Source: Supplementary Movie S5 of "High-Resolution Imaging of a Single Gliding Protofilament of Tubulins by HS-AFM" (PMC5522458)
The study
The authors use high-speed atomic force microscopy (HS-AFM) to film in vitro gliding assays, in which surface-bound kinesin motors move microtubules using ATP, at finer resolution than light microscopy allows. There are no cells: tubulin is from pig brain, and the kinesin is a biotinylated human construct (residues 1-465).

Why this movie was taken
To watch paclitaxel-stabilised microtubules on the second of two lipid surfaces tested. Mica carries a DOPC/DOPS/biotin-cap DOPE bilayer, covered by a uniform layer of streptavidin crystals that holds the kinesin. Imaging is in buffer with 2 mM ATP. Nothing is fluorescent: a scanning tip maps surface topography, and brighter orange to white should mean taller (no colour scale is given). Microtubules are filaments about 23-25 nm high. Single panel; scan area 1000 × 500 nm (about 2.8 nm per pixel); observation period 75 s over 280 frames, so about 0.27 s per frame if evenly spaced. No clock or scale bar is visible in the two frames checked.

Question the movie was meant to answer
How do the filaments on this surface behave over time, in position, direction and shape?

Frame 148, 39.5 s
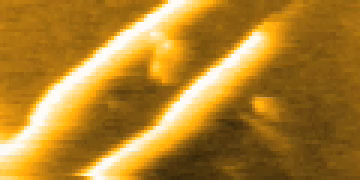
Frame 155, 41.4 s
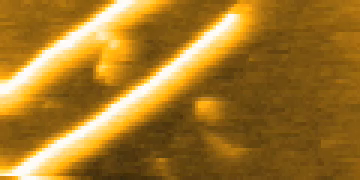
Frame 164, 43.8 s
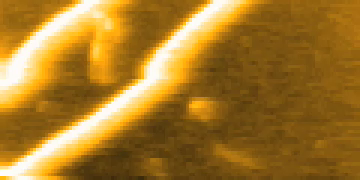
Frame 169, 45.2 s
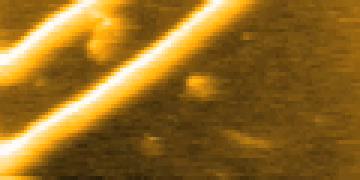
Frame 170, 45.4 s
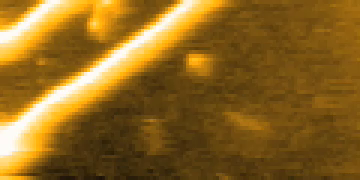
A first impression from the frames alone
Freed strand glides on its own, stalls about 10-12 s and restarts with the same end leading. Frames show: against fixed bumps the strand slides lengthwise at 20-30 nm/s (37-45 s), creeps until about 47 s, rests until about 57 s, then moves again and peaks near 50-60 nm/s (66-69 s). The outer end leads throughout. Known: kinesin can walk on a single protofilament (PMC3416812). Inference: one or a few surface kinesins carry it by its fixed polarity. The stall suggests loss of engagement or a pinning contact on so short a piece.

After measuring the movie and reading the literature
Freed microtubule strand glides, stalls, then restarts forwards
One thin strand torn from a gliding microtubule moved along its own length on a motor-coated surface, stopped for 10-12 seconds, then went on with the same end leading; the paper already reports that such strands glide slowly and pause.

The tests that would settle the cause cannot be run here: no movie lacks ATP, rotates the scan or marks polarity. What follows is one strand, one movie and one long stall.

The sequence itself is real. Aligned to the isolated bump, the freed strand moves at about 28 nm/s until 45 s, rests until about 57 s, restarts, slows again near 64-66 s, bursts to about 62 nm/s at 66.5-69 s and fades to 15 nm/s. A second tracker, started once instead of guided along the path, gives the same order: 0.1 nm/s during the rest and 63 nm/s in the burst. The same end leads in 40 of 43 moving steps, and during rest forward and backward steps are about equal. Other spots stay within a few nm, apart from a 13-15 nm shift after frame 250.

Motor-driven gliding is the best account. Motion follows the strand's own axis while its heading changes by about 97 deg, and it stops for ten seconds under unchanged scanning, which argues against probe drag without excluding it. For the stall, the first reader offered loss of engagement or pinning. The strand keeps its position to 1-3 nm and its angle to about 2 deg, so being held is likelier (inference). However, no spot appears at the site after the strand leaves, so what held it is unknown.

The paper covers the main point. It reports slow gliding of split protofilaments, about 60 nm/s on this lipid, with short paths and pauses, plots pauses that I read as 1-3 s in Fig. S6b, and names the strand's motility in this movie's caption. Fig. S7 draws a straight protofilament held on kinesins; Fig. 3 shows curled ones on mica. Bundles split from microtubules are known to glide slowly and curve strongly (PMC5175155), and kinesin can walk on one protofilament (PMC3416812).

None of the other four movies gives a repeat. S4 is mostly repeated pictures and my tracking failed there; S1 was not tracked; S3 and S2 showed no freed strand in frames viewed.

What remains is small: this stall looks longer than those plotted, and the strand turns left. I first described the turn as one steady arc. That was wrong: the radius is about 138 nm before the stall and 270 nm after. It is a detail of one strand, not evidence of a rule.

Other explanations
1. Probe drag moves or steers the strand (about 12%). For: net motion is largely along +x, presumed the fast-scan axis, and the turning has no known cause. Against: velocity follows the strand axis even at 56 deg, and the same scanning moves it 0 nm for 10 s. Not excluded without a rotated scan or ATP-free control.
2. Drift, pans or playback (about 2%). Against: two other spots stay within a few nm for most of the track while the strand travels about 500 nm; no near-duplicate consecutive frames here.
3. Motors lost, then recaptured (about 10%). Against: frozen position and angle.
4. Stall set by operator pans (about 5%). For: it begins between pans at 44.4 and 45.4 s. Against: it continues through the 48.1 s pan, and the restart begins around 57 s, before the 58.6 s pan; the independent tracker puts it a little later, by 57.8-59.7 s, so this order is only moderately secure.
Separate question: single protofilament or thin bundle? Cannot be settled without a height scale.

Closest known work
PMC5522458 (source; opened): nearest. Same kind of event, gliding with pauses; does not single out this stall's length, the same-end restart or the turn.
PMC5175155 (opened, passages read): bundles split from microtubules stay mobile, slower (270 vs 480 nm/s), strongly curved and ring-forming, no motion at 0 mM ATP; thicker bundles by fluorescence, no stall in passages read.
PMC3416812 (opened, passages read): kinesin walks on a single protofilament of zinc sheets; not a free strand gliding.
PMC6510761 (opened, one passage read): motor spacing in gliding at low density; whole microtubules.
Left as new: only the details of one strand.

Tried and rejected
A free-running rod fit hit its length bound; a heavier fit gave no output. The rod fit used here is seeded from the montage, so I ran a centroid tracker started once; it confirmed the timing. Dropped: a single steady arc (two radii), shortening from 125 to 90 nm (depends on angle and background), and S4 as support for a held strand (duplicate frames, failed tracking). No pinning spot found. Whether the parent microtubule stalled at the same time cannot be tested, since its tip had left the view.

